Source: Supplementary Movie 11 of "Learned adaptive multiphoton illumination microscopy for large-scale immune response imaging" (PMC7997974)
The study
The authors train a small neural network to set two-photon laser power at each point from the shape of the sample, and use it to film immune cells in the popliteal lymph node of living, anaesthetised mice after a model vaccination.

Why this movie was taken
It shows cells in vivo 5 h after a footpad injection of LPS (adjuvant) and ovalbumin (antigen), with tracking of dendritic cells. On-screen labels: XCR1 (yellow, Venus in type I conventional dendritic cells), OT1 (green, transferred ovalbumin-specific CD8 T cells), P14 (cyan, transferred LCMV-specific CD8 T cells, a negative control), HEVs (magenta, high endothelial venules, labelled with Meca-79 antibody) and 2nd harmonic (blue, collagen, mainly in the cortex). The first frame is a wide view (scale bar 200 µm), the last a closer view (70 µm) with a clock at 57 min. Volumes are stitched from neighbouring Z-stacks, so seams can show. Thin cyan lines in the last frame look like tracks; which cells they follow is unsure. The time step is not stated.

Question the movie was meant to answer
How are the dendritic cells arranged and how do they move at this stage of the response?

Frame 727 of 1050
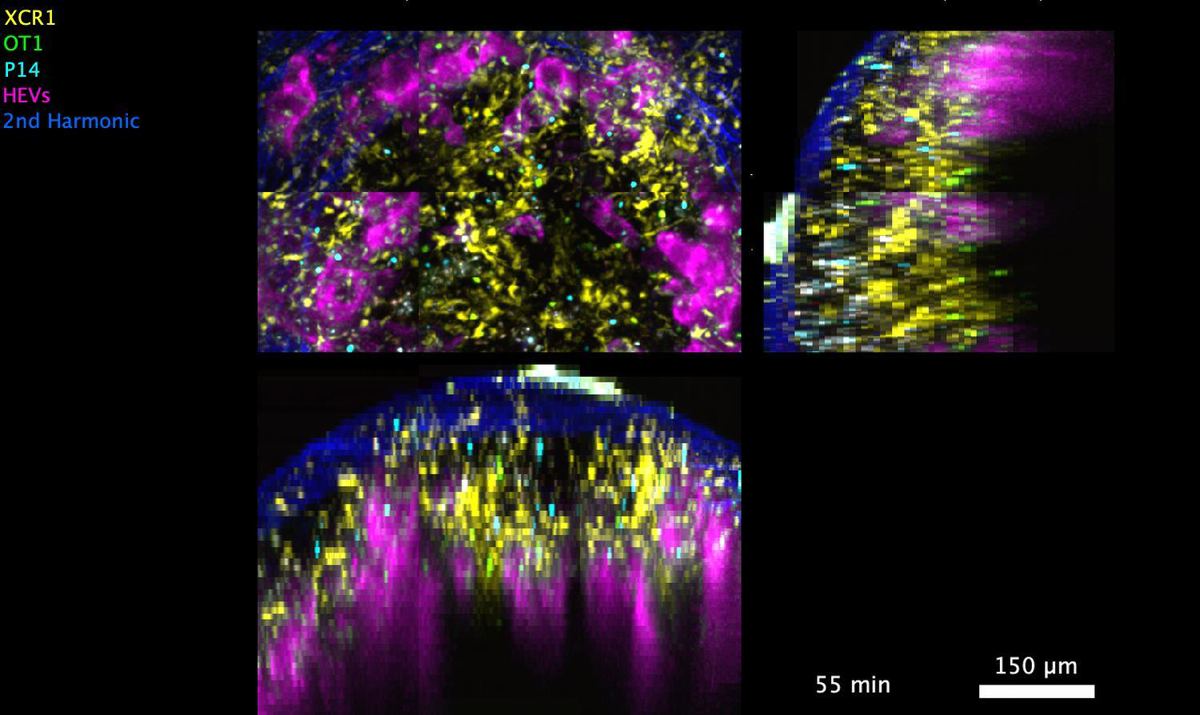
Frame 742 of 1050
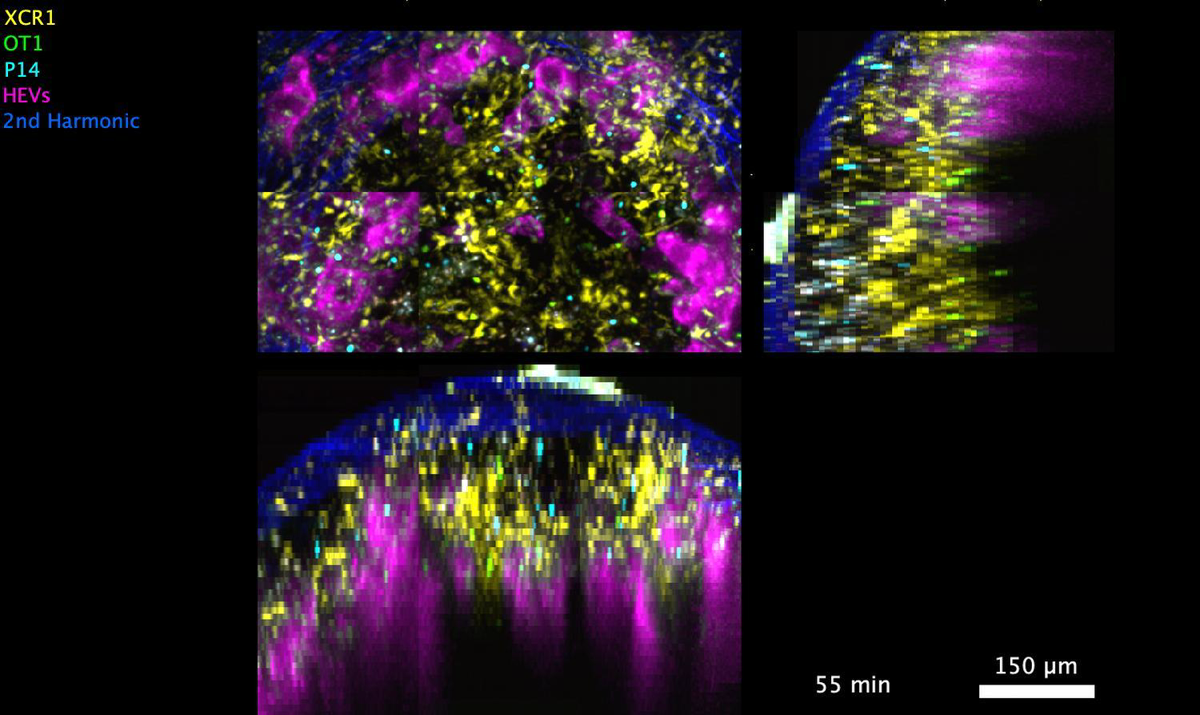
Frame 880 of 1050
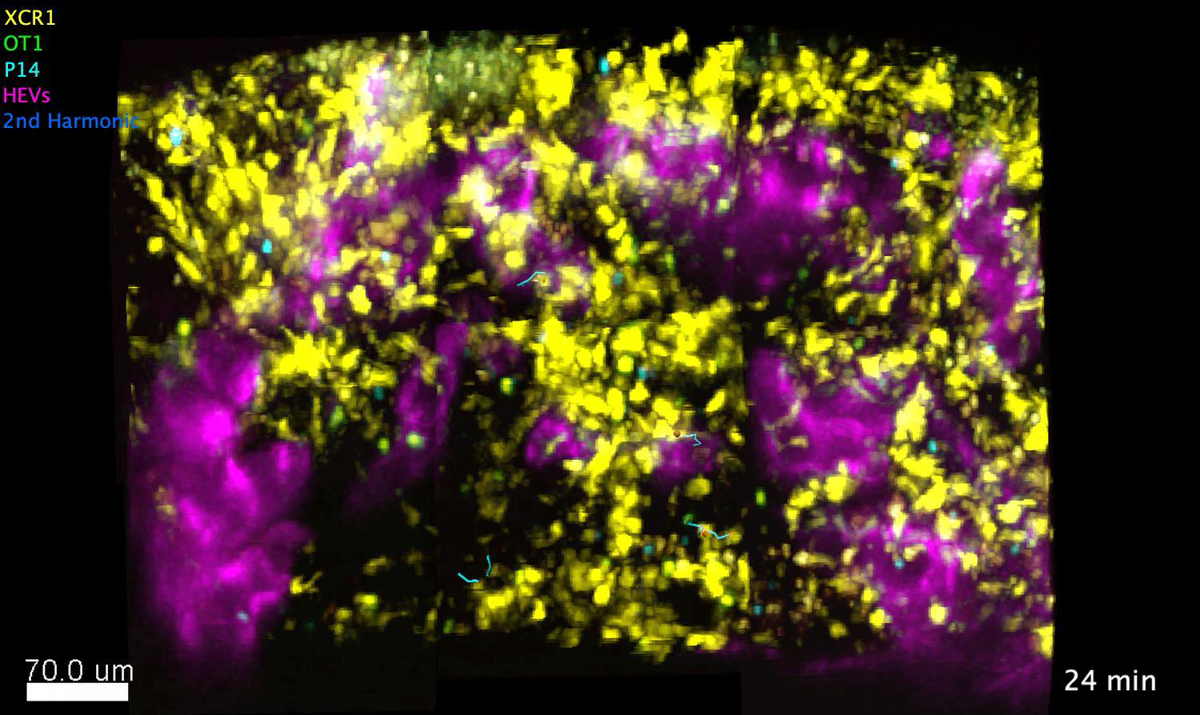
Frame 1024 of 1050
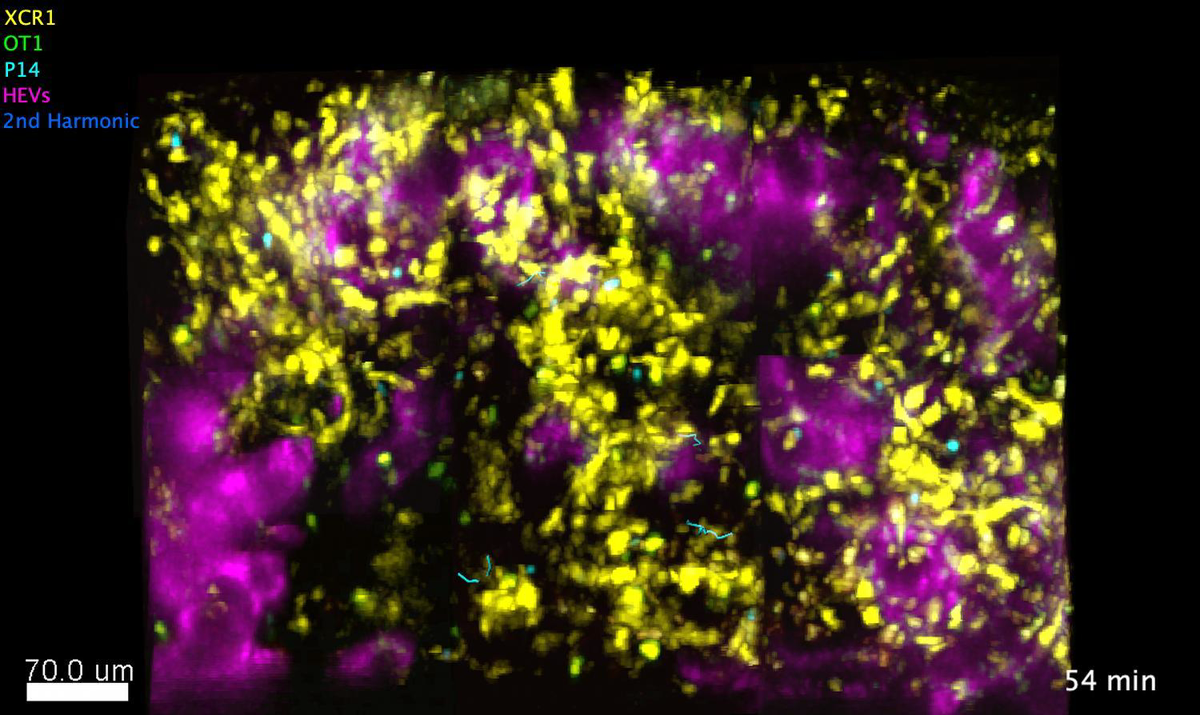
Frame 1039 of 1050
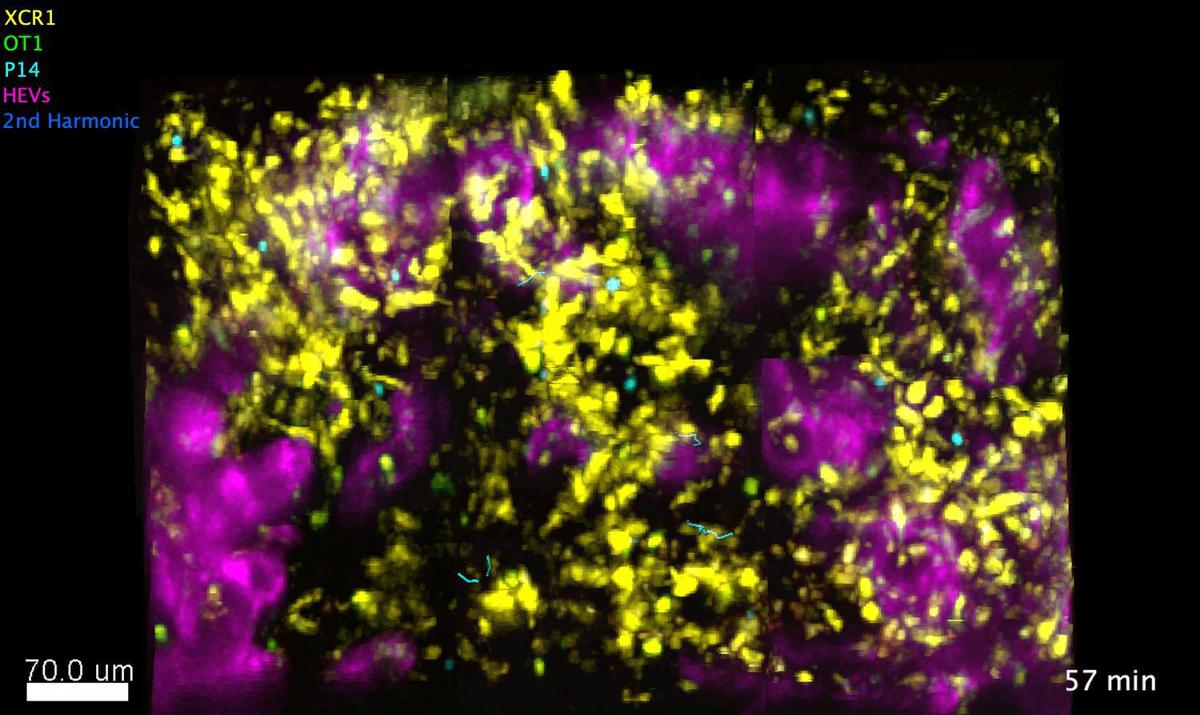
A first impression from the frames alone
XCR1+ bodies appear inside a ring-like HEV profile that opens around them. Frames: within the Meca-79 area, XCR1+ bodies first form a small hooked or ring shape (about 30-51 min), and by 57 min an XCR1+ body lies in a dark, lumen-like hole bordered by Meca-79. This is separate from the left-flank ring in the notes. Inference: a dendritic cell may sit against, extend into, or lie within an HEV, for example a perivascular cell sampling the vessel or a blood-derived precursor entering. Depth overlap or a cell in a gap between branches could look the same.

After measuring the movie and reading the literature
Dendritic cells overlap a vessel; entry not shown
In one vessel of one movie, dendritic-cell signal overlaps a dark hole at all 20 time points and is about as common as elsewhere in that region, so the pictures do not show cells arriving in the vessel, and cannot say whether they are inside it.

The deciding test cannot be run: there is no lumen dye, and the orthogonal planes shown do not usefully cut the hole. Whether the cells are inside or outside the venule is therefore unknown. What follows concerns one site in one movie.

The still picture is real. Beside the seam, late frames show yellow shapes in a dark patch bordered by Meca-79. The story in time is not confirmed. Yellow signal is there at 20 of 20 time points in the 3D view and at 20 of 20 in the matched hole of the single-section view. This does not prove a single staying cell: 256 of 810 boxes of that size in the tile are also always occupied. The amount in the section view is above the median at every time point but not extreme, at the 68th-87th percentile.

Some measurements go the other way. In the section view the hole deepens modestly (centre/rim 0.56-0.69 in the first ten time points, 0.42-0.55 in the last ten) and XCR1 area rises slightly, from about 0.30 to 0.37. Because yellow lies in the hole there too, 3D projection alone is not the answer. The cause of the changing outline is also untested. Other vessels change, one ring fading and another clearing, and the imaged field slid about 39 um over the registered tissue. But a validated estimate found no z shift at 17 of 20 time points, and the target changed least of six vessel areas. Movie 6 shows Meca-79 fading even after registration.

None of the five other movies opened can test a repeat. A second ring in this movie also overlaps XCR1 signal at 20 of 20 time points.

The paper reports clusters nearer HEVs at 24 h and plots density, distance and motility against HEV distance for control and 24 h. Its 5 h figure shows no HEVs. The nearest paper, PMC9715433, filmed perivascular CD11c+ cells on HEVs of the same node with a lumen dye. What is left here is only that XCR1-Venus cells overlap a venule at 5 h.

The best reading is resident dendritic cells against, or in the fork of, a venule, seen with axial blur: about 65%. A cell or process within the wall is possible. Entry from blood is not shown, and cell turnover was not tracked.

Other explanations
None is excluded by a direct test; percentages are judgement.

(a) XCR1+ cell or process within the vessel wall or perivascular sheath, about 18%. For: yellow in the hole of the section view at 20 of 20. Against: no lumen marker; amount not extreme (68th-87th percentile).

(b) Blood-derived XCR1+ cell in the lumen or crossing, about 5%. For: DC precursor entry is described in the introduction of PMC6773441; mild late rise. Against: no entry step seen; signal from 0 min. Turnover of cells cannot be excluded, as identity was not tracked.

(c) Autofluorescence or bleed, about 7%. For: autofluorescent cells are numerous and immobile. Against: colours (163,140,63) and (168,132,111) resemble other XCR1 objects nearby; raw channels were not available.

(d) Real change of vessel shape or opening, about 5%. For: section-view deepening. Against: 3D ratio mostly low from 3 min; outlines elsewhere change too.

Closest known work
Nearest: PMC9715433 (opened). Intravital imaging of popliteal node HEVs; perivascular CD11c+ DCs cover the reticular sheath and T and B cells prefer to exit there; dextran marks the lumen. Same: DCs apposed to HEVs in living nodes. Differs: CD11c-YFP, lumen resolved, no 5 h LPS/OVA. Left as new: only that XCR1-Venus cells are the overlapping cells at 5 h, at one site, with position unresolved.

PMC6773441 (opened): DC distance from PNAd+ HEVs, S1P dependent; transferred BMDCs in sections, no XCR1 time-lapse.

PMC10485604 (opened): CD11c+ cells around HEVs in human melanoma nodes, fixed tissue.

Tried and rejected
Rigid z drift as cause: not detected, with a working control. Orthogonal slices through the hole: not available. Enrichment of XCR1 in the hole: above the median at 20 of 20 time points but never beyond the 87th percentile. Persistence as proof of one sessile cell: rejected, since 256 of 810 boxes are also always occupied. Repeat: not testable in 5 movies.

